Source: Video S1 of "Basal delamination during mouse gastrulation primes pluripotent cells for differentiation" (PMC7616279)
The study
The authors grow mouse pluripotent cells in Matrigel as self-renewing 3D epiblast stem cell (3D EpiSC) spheroids, in medium with bFgf2, Activin-A, a Wnt inhibitor (XAV939) and a Bmp inhibitor (Noggin). They use these as a model of the epiblast around gastrulation, to study how tissue architecture, proliferation and cell fate are related.

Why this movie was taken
To follow cell shape, cell position and Brachyury reporter signal together in living cells. The spheroid comes from a LifeAct-GFP; Brachyury IRES H2B-mCherry double reporter mouse ES cell line. Left: green, F-actin (LifeAct-GFP). Middle: magenta, Brachyury reporter (H2B-mCherry, nuclear). Right: merge, with one cell outlined in white by hand along its F-actin membrane signal. The first frame also has a white arrow, whose target is not explained in the text. Spinning disk confocal; stacks every 5 min, 2 µm Z steps, for up to 15 h. No clock is printed; the exact span of this clip is not stated. Scale bar probably 30 µm, as in the related figure.

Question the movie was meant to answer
What happens over time to the shape, position and Brachyury reporter signal of the outlined cell, and how are any changes related in time?

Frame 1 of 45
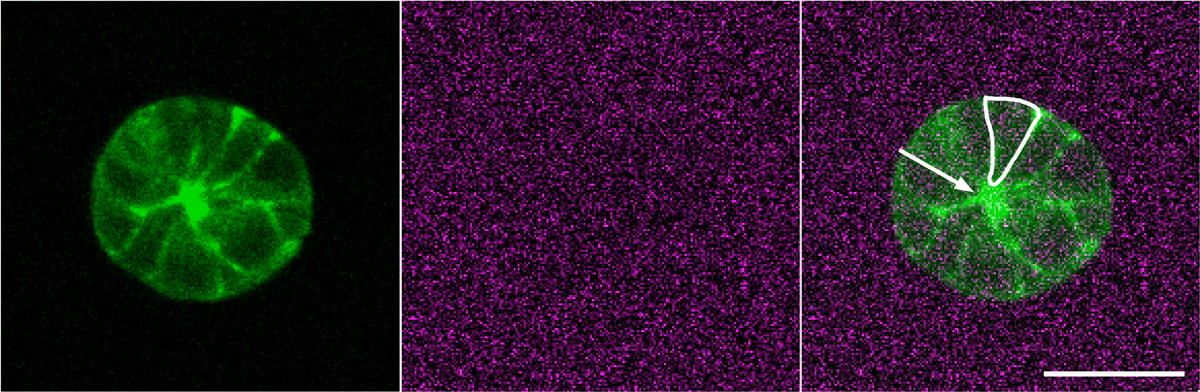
The spheroid is a small epithelial rosette of epiblast-like cells, each polarised between the Matrigel outside and a shared centre. LifeAct shows this layout: F-actin runs along the radial cell borders and concentrates where the narrow cell ends meet. That hub, where the arrow ends, is most likely the common apical domain. In related epithelial rosettes, actomyosin and junctions constrict the apices while integrins bind matrix at the basal side, giving wedge-shaped cells. No open lumen is resolved in this plane, so it is either closed or very narrow.

The outlined cell is fully integrated in this epithelium, with a broad base at the spheroid's edge and a tapered apex reaching the actin hub. No nucleus, in this cell or its neighbours, shows Brachyury reporter above the detector noise, so the reporter is off or below detection.

FGF and Activin support the primed epiblast state, while XAV939 and Noggin restrain the Wnt and BMP signals that promote primitive streak fate, so any Brachyury would have to arise despite that restraint. The movie can test whether a cell loses its wedge shape or apical attachment before or after the reporter appears. H2B-mCherry must be translated and mature, and it is stable, so its signal will lag transcription and outlast it.

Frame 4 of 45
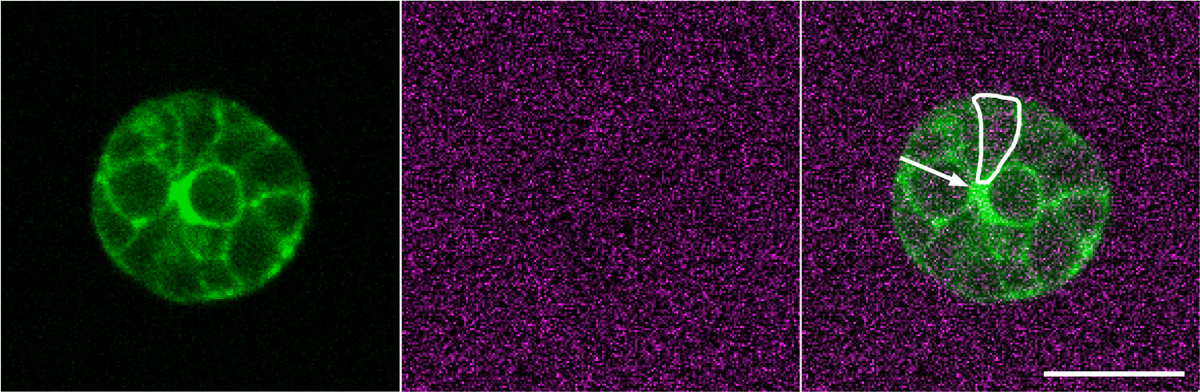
A neighbouring cell has rounded up against the apical actin hub, most likely to divide, while the outlined cell stays in the epithelium. By frame 4 the neighbour has a nearly circular cortex lined with F-actin and displaces the hub into a crescent along its side. In the mouse epiblast, nuclei move apically and divide near the apical surface (PMC3704669), which would fit. With no chromosome marker or division visible yet, a cell moving through the plane or being extruded remains possible. Another cell on the arrow's side has also become rounder, but nearer the periphery.

The outlined cell keeps both basal and apical contacts. Its base narrows and its apical half bends, probably because its neighbours rearrange and crowd it, though plane shifts may contribute. The arrow follows the hub beside its apex, supporting the apical reading. No Brachyury reporter stands out in frames 2 and 3. By frame 4 a trace in this cell is at the very limit of detection, too weak to call. These early shape fluctuations are not yet loss of epithelial form.

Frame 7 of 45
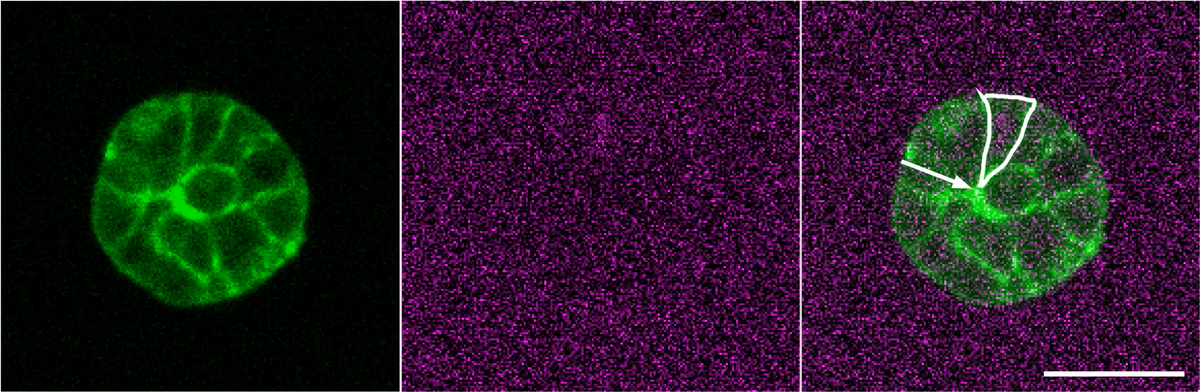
The outlined cell may be starting to show Brachyury reporter while still a fully epithelial wedge. By frame 7 a faint, nucleus-sized patch of H2B-mCherry lies in its basal half, barely above noise, so later frames must confirm it. If real, transcription began earlier, given the maturation lag, with the cell still spanning from Matrigel edge to actin hub.

Its base and side fluctuate without a lasting trend, but its apical end tapers to a point in frames 6 and 7. The apex may be constricting, or the neighbour and a small plane shift may be narrowing it; either way, it has not visibly detached.

The rounded central neighbour persists beside the hub, becoming slightly smaller and oval without visible division, so mitosis remains unproven. Its interior has cytoplasm-like LifeAct signal, favouring a cell over a lumen. The rounded cell on the arrow's side loses its circular outline by frame 6; division or movement out of plane could explain this.

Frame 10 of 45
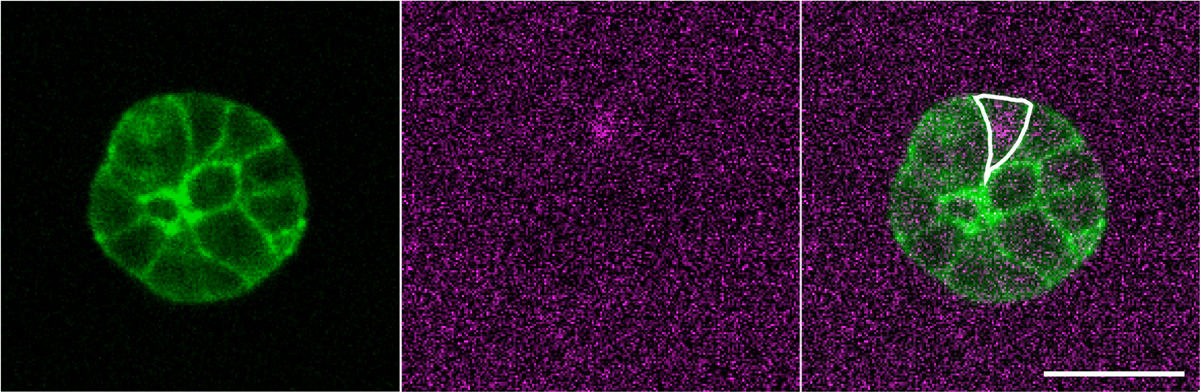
The outlined cell has switched on the Brachyury reporter while still built as an epithelial wedge. The faint H2B-mCherry patch from frame 7 recurs in the same basal-half position in every frame, stands clearly above noise from frame 8 and is strongest by frame 10, confirming the earlier tentative call. No other cell in this plane shows it, so the activation is local to one cell despite shared medium that restrains Wnt and BMP. Why this cell escapes is not visible; local Wnt signalling or chance variation are guesses.

The cell keeps its broad base, but its apical contact has become doubtful. Its apical end is now a stalk no wider than the F-actin border it shares with the rounded central neighbour, so a true contact can't be told from the neighbours' own cortex. The hand-placed arrow that marked the hub beside this apex is absent from frame 8, perhaps because the annotators no longer saw contact. Reporter onset and the thinning of the apex therefore overlap. Bulging neighbours on both sides probably squeeze the apex; apical constriction, which precedes ingression at the mouse primitive streak (PMC10171865), would also fit.

A second, smaller F-actin-lined profile appears across the hub by frame 8 and flattens by frame 10. It could be a cell's apical end or a small lumen.

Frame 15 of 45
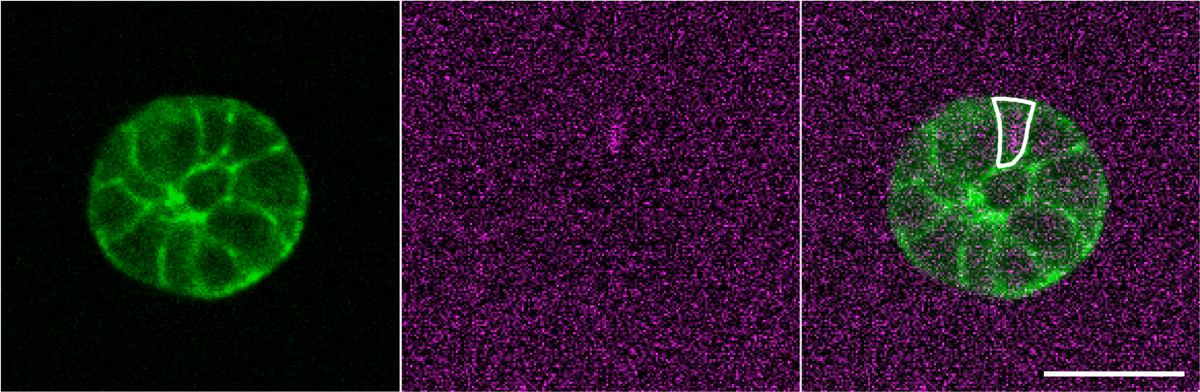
The Brachyury-reporting cell now withdraws from the apical hub in this plane, shortly after its reporter became clear. The thin stalk of frame 10 is gone by frame 11 and does not return; the cell's depth falls from about 19 µm to about 15 µm and holds there to frame 15. It ends against the rounded central neighbour, its tip mostly blunt from frame 13, while its base still lies at the Matrigel edge. Apical retraction, as in the early steps of epithelial-mesenchymal transition at the primitive streak, would fit. A stalk too thin to resolve or running out of plane is also possible, and if the rounded central profile were really lumen, the cell would still be touching apical surface.

The H2B-mCherry signal persists in this cell alone without a clear rise. The nucleus looks radially elongated by frame 15 as the cell narrows. The neighbour on the hub-arrow side swells and rounds from frame 12 to frame 15, so lateral squeezing is a likely cause.

The second, smaller F-actin-lined profile closes by about frame 13 and the hub becomes more compact, so the apical centre is remodelling too.

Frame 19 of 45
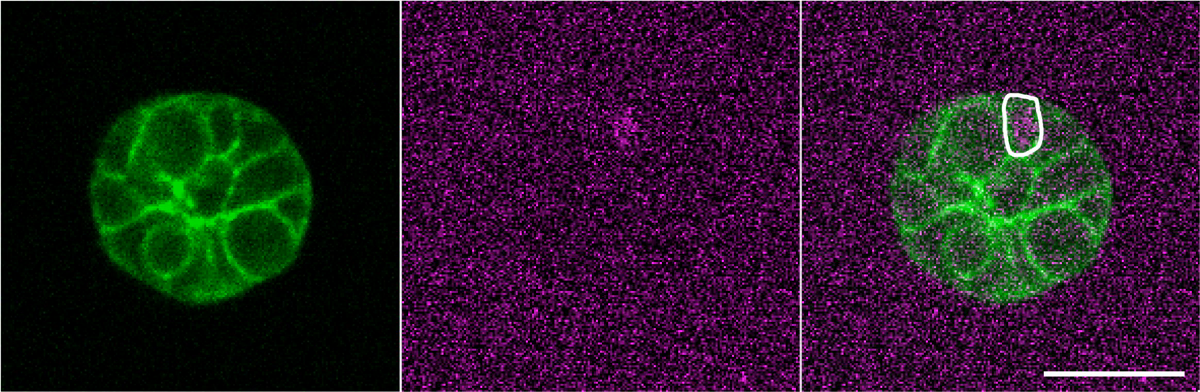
The Brachyury-reporting cell is giving up its wedge shape and shortening toward its basal side, which strengthens the case for apical retraction after reporter onset. Its tip still tapers at frames 16 and 18, but by frame 19 the cell is a short, rounded block on the Matrigel edge, with a narrower base and its inner end farther from the actin hub. The compact shape is new and needs later frames to confirm it. Loss of apical junctions or tension could produce it, though crowding by neighbours or a tilt out of plane could too.

The H2B-mCherry nucleus is broader and rounder than at frame 15, as expected if lateral squeezing eases. Its signal is slightly clearer by frames 18 and 19, but noise prevents calling a firm rise. It remains the only visible reporter-positive nucleus.

The central neighbour still separates this cell from the hub. Across the hub, another cell shows a nearly circular cortex by frame 19, possibly mitotic rounding, without reporter, so rounding alone does not mark Brachyury cells.

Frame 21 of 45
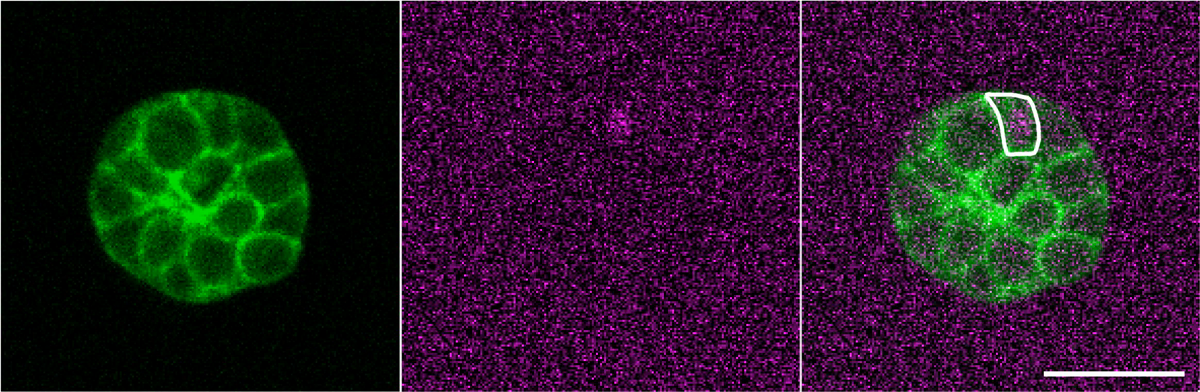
The Brachyury-reporting cell remains short and withdrawn from the actin hub, while its basal side spreads again along the Matrigel edge. The blunt inner end in frames 20 and 21 supports apical shortening, but the narrow base and fully rounded shape at frame 19 were transient. One basal corner now reaches over a large neighbour with a nearly circular cortex. Probably that neighbour's rounding frees basal space, which the reporter cell fills through its remaining matrix adhesion; active spreading would also fit. It has not left the epithelium, and H2B-mCherry stays confined to its nucleus without a clear rise.

Across the hub, the cell that was circular at frame 19 has probably divided. It is still round at frame 20 and is replaced at frame 21 by two near-equal profiles, one at the hub and one at the periphery, each about half its area and together about filling its place. Rounding followed by an even split favours cytokinesis along the radial axis. No cleavage furrow is caught at this frame interval, and several other outlines change together, so rotation or a plane shift is not excluded.

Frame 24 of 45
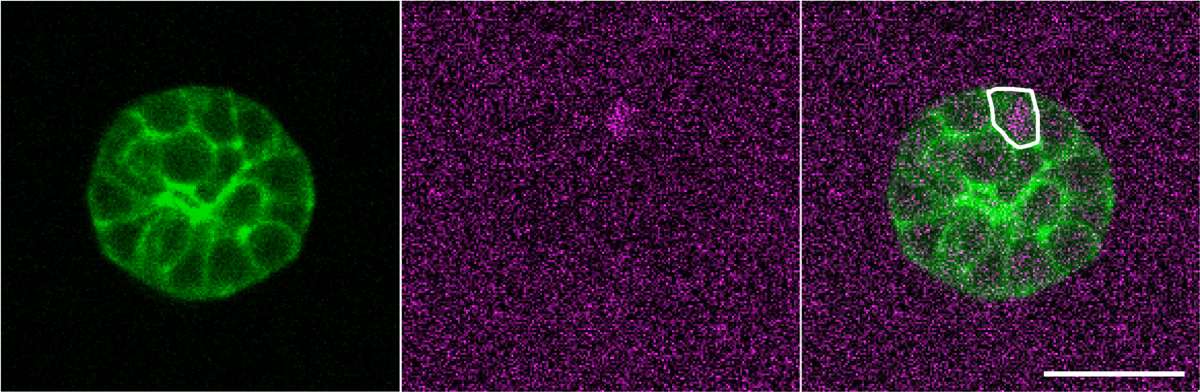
The Brachyury-reporting cell stays short and basal while the epithelium beside it reorganises, so its withdrawal from the apical hub now looks sustained rather than a passing fluctuation. Its inner end stays well short of the hub through frame 24, with rounded neighbours in between, and its base remains on the Matrigel edge. The basal corner extended at frame 21 is largely drawn back by frame 24, so that spreading was transient and probably followed its neighbour's shape.

That large round neighbour has probably divided. At frame 22 a small peripheral profile and a larger one nearer the hub lie where it had been; the inner one has roughly three quarters of its area, and the two together slightly exceed it. Radial division with unequal sections through the daughters would fit; no furrow is visible, so inward displacement or a plane shift remains possible. The inner profile rounds up at the hub by frame 24 and takes over the position between reporter cell and hub, while the earlier central neighbour shrinks to a narrow profile at its side.

H2B-mCherry remains in this one nucleus at a steady total; its flatter, dimmer look at frame 23 suggests nuclear tilt, focus or noise, not changing expression. The hub shows a narrow F-actin-lined gap by frame 24, possibly a slit-like lumen, so apical organisation persists elsewhere.

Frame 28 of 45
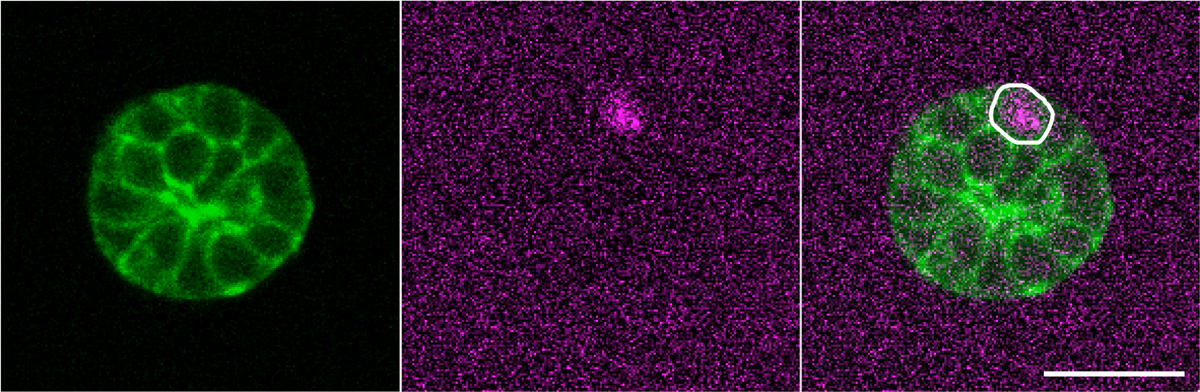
The Brachyury-reporting cell now rounds up at the basal edge as its reporter signal becomes clearly stronger. It is still a blunt polygon at frame 25, loses its remaining inner taper over frames 26 and 27, and is nearly circular by frame 28, against the Matrigel edge and well away from the apical hub. Loss of epithelial adhesion and tension, as in epithelial-mesenchymal transition, would fit. So would mitotic rounding at a basal position, which has been reported in the epiblast at the mouse primitive streak (PMC10171865).

H2B-mCherry brightens from frame 25, the first rise clearly above the noise, and its total grows about 2.7-fold between frames 24 and 28. Accumulating reporter is the simplest explanation, so weak onset preceded the apical withdrawal and the stronger signal follows it. A rise this fast may also include the nucleus moving into focus. By frame 28 the signal has a dense, off-centre core, so chromatin condensing before division could contribute too. Separated chromatin masses would favour mitosis.

The new round neighbour stays between this cell and the F-actin hub, so the rest of the rosette keeps its apical organisation.

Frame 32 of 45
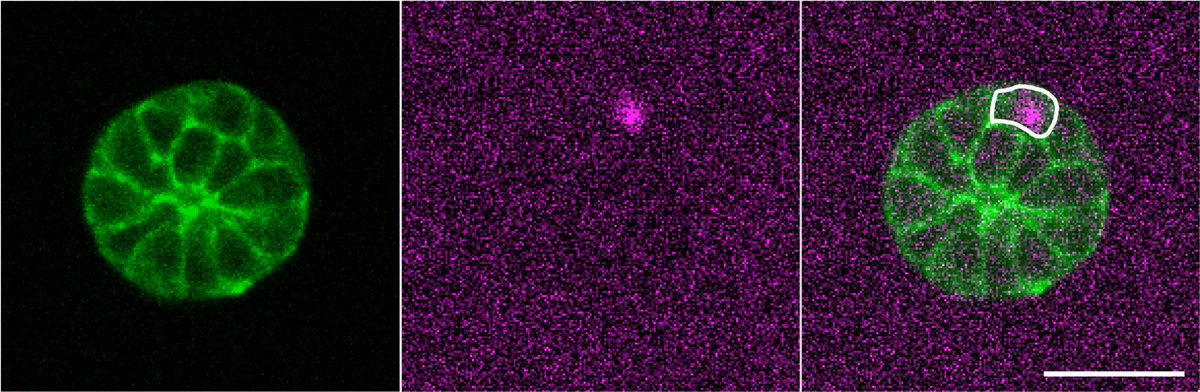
The Brachyury-reporting cell loses its round shape without dividing and flattens along the Matrigel edge, so the near-circular form at frame 28 was transient. From frame 29 it is broader along the edge than it is deep, and its inner face bends around the rounded central neighbour. This suggests a soft, basally attached cell moulded by its neighbours. A blunt inner corner pushes between neighbours at frames 29 to 31, but it does not extend to the apical hub, so apical contact is not regained in this plane.

H2B-mCherry stays a single mass with no separated chromatin, which weakens the mitosis reading. Its total drops by about a third from frame 28 to frame 31, then partly recovers in a smaller, denser patch by frame 32. Histone-bound reporter is too stable to be lost and remade this quickly, so nuclear tilt or focus is the likelier cause and probably also shaped part of the preceding rise. The signal nevertheless stays well above its level before frame 25.

The central neighbour becomes more oval and still contacts the hub, while other cells form clear radial wedges. Loss of epithelial shape therefore remains local to the reporter cell and its immediate surroundings.

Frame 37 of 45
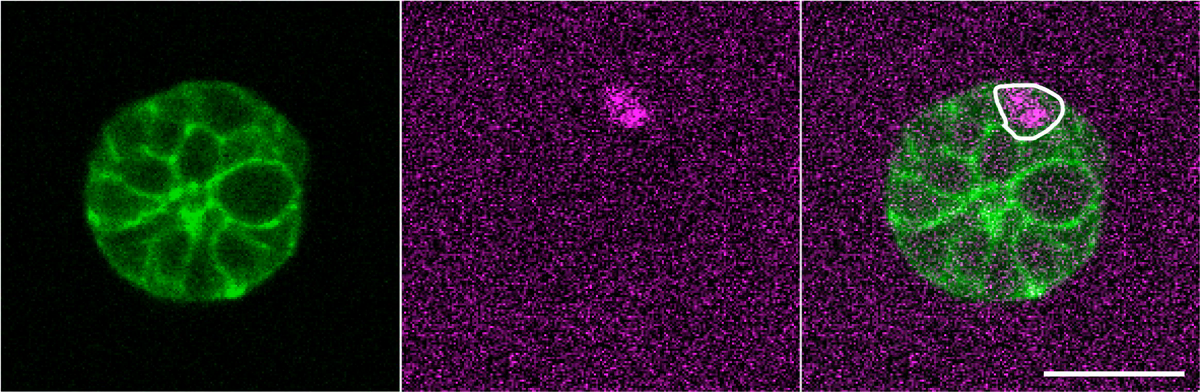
The Brachyury-reporting cell stays confined to the basal edge and keeps changing shape there, while its reporter signal becomes stronger and more extensive. It draws in from the flattened form, is compact by frames 34 and 35, then broadens again along the Matrigel edge by frame 37, remaining only about 11 to 13 µm deep. These swings suggest a cell without stable apical anchoring, though pressure from neighbours could drive them.

H2B-mCherry recovers from its earlier dip and fills a larger, elongated area by frames 36 and 37, with a total about a fifth above the frame 28 peak, consistent with further reporter accumulation well after apical withdrawal. By frame 37 it has a dense part and a fainter, more peripheral part. A lobed or tilted nucleus could look like this, as could early chromatin separation, but the outline is undivided.

A reporter-negative wedge cell nearby enlarges and rounds while still reaching the hub, possibly preparing to divide. The hub persists, so the rosette's apical organisation remains intact.

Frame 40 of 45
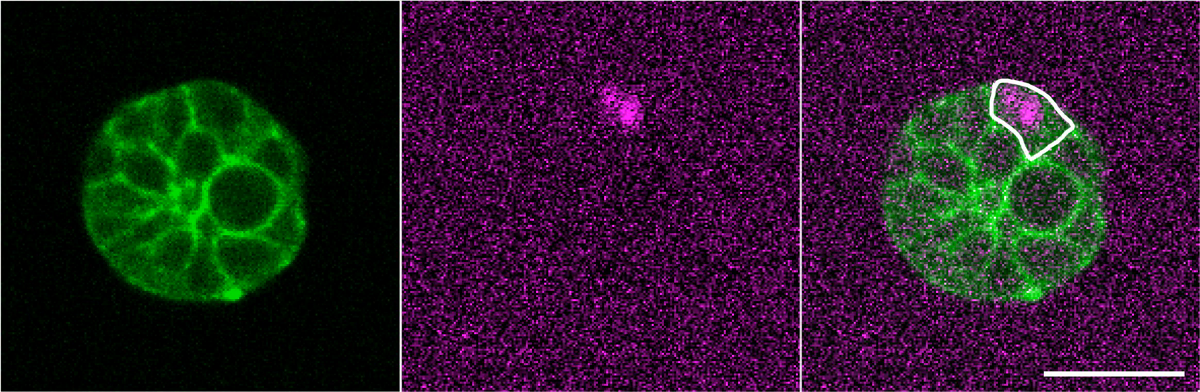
The Brachyury-reporting cell now appears to span more of the epithelium's depth, with an inward extension between its neighbours while its nucleus stays at the basal edge. It is compact at frame 38, about 12 µm deep, and by frame 39 a tapered extension makes it about 17 µm deep and ends at the cortex of the large rounding cell. By frame 40 the extension is broader, and another corner reaches along the Matrigel side. The tip still stops short of the apical hub, so apical contact is not regained in this plane. Because the change comes within one interval, and hazy F-actin already filled that gap at frame 38, the cell may be tilting into the plane; passive filling of space or mesenchymal-style protrusion would also fit.

Passive filling is plausible because the large reporter-negative neighbour becomes nearly circular against the hub over the same frames, changing the space around it. Apical mitotic rounding is now the likeliest reading for that neighbour, though no division is visible.

H2B-mCherry keeps its dense and fainter parts without separating, which favours a lobed or tilted nucleus over division, and it does not rise further. A small F-actin ring at the hub by frame 40 may be a tiny lumen, so apical organisation continues there.

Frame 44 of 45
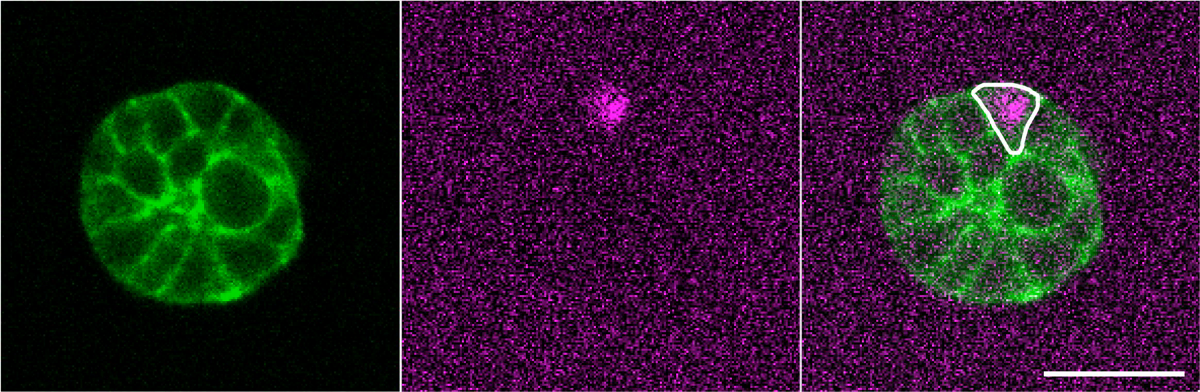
The Brachyury-reporting cell ends this stretch as a short, tapered cell on the Matrigel edge, still cut off from the apical hub in this plane. Its corner along the Matrigel is drawn back by frame 41. Its inner tip touches the round neighbour's cortex at frames 41 and 42, is blunt and shorter at frame 43, then tapers again by frame 44. Such back-and-forth favours a soft tip filling the gap between neighbours, or small tilts of the plane, over directed mesenchymal protrusion, and the taper alone does not show a restored epithelial wedge. A small reporter-negative cell becomes distinct beside it at the edge from frame 43, so the plane is probably shifting a little.

The H2B-mCherry nucleus keeps its off-centre dense part within one undivided mass through frame 44, further weakening the division reading. The signal stays clear without rising, so the order remains weak onset, apical withdrawal, then stronger reporter.

The large neighbour stays nearly circular beside the hub without a furrow, so mitosis is still plausible but unproven. The tiny ring in the hub gives way to dense F-actin by frame 44, so no stable lumen is established in this plane.

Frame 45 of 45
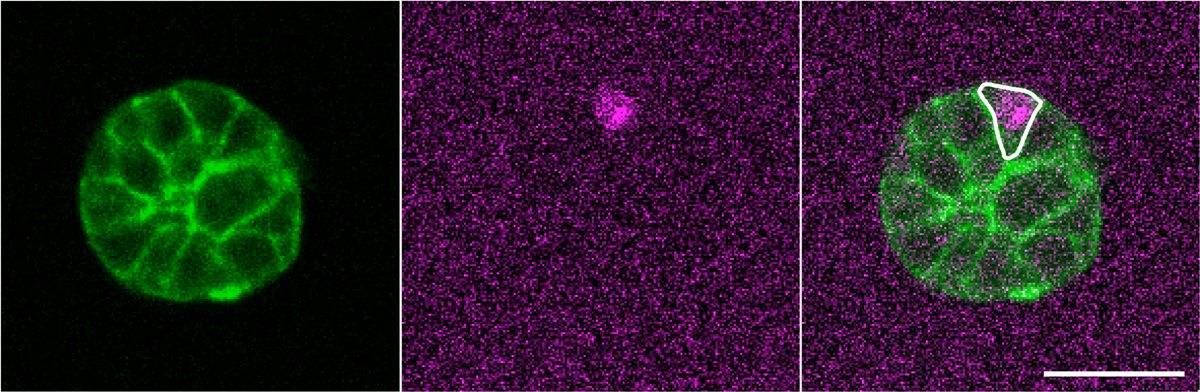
The movie ends with the Brachyury-reporting cell still basal and separated from the main apical hub, although its inner tip is slightly longer and narrower by frame 45. The tip now meets a thick F-actin border that runs along the large neighbour to the hub. Apical contact outside this plane therefore can't be excluded.

That large neighbour loses its circular shape in one frame, after about half an hour of rounding, and becomes about 1.6 times as long as wide with straighter sides. Elongation at anaphase would fit mitosis, but no furrow or daughters are visible. The small round central profile shrinks and fades at the same time, so a plane shift may contribute.

H2B-mCherry still shows a dense part beside a fainter one within one mass, so a lobed or tilted nucleus remains likelier than division. Overall, faint reporter onset overlaps the thinning of the apex, apparent apical withdrawal follows, and most of the signal accumulates afterwards, an EMT-like sequence without visible exit from the spheroid. One cell's timing cannot show which change causes the other.

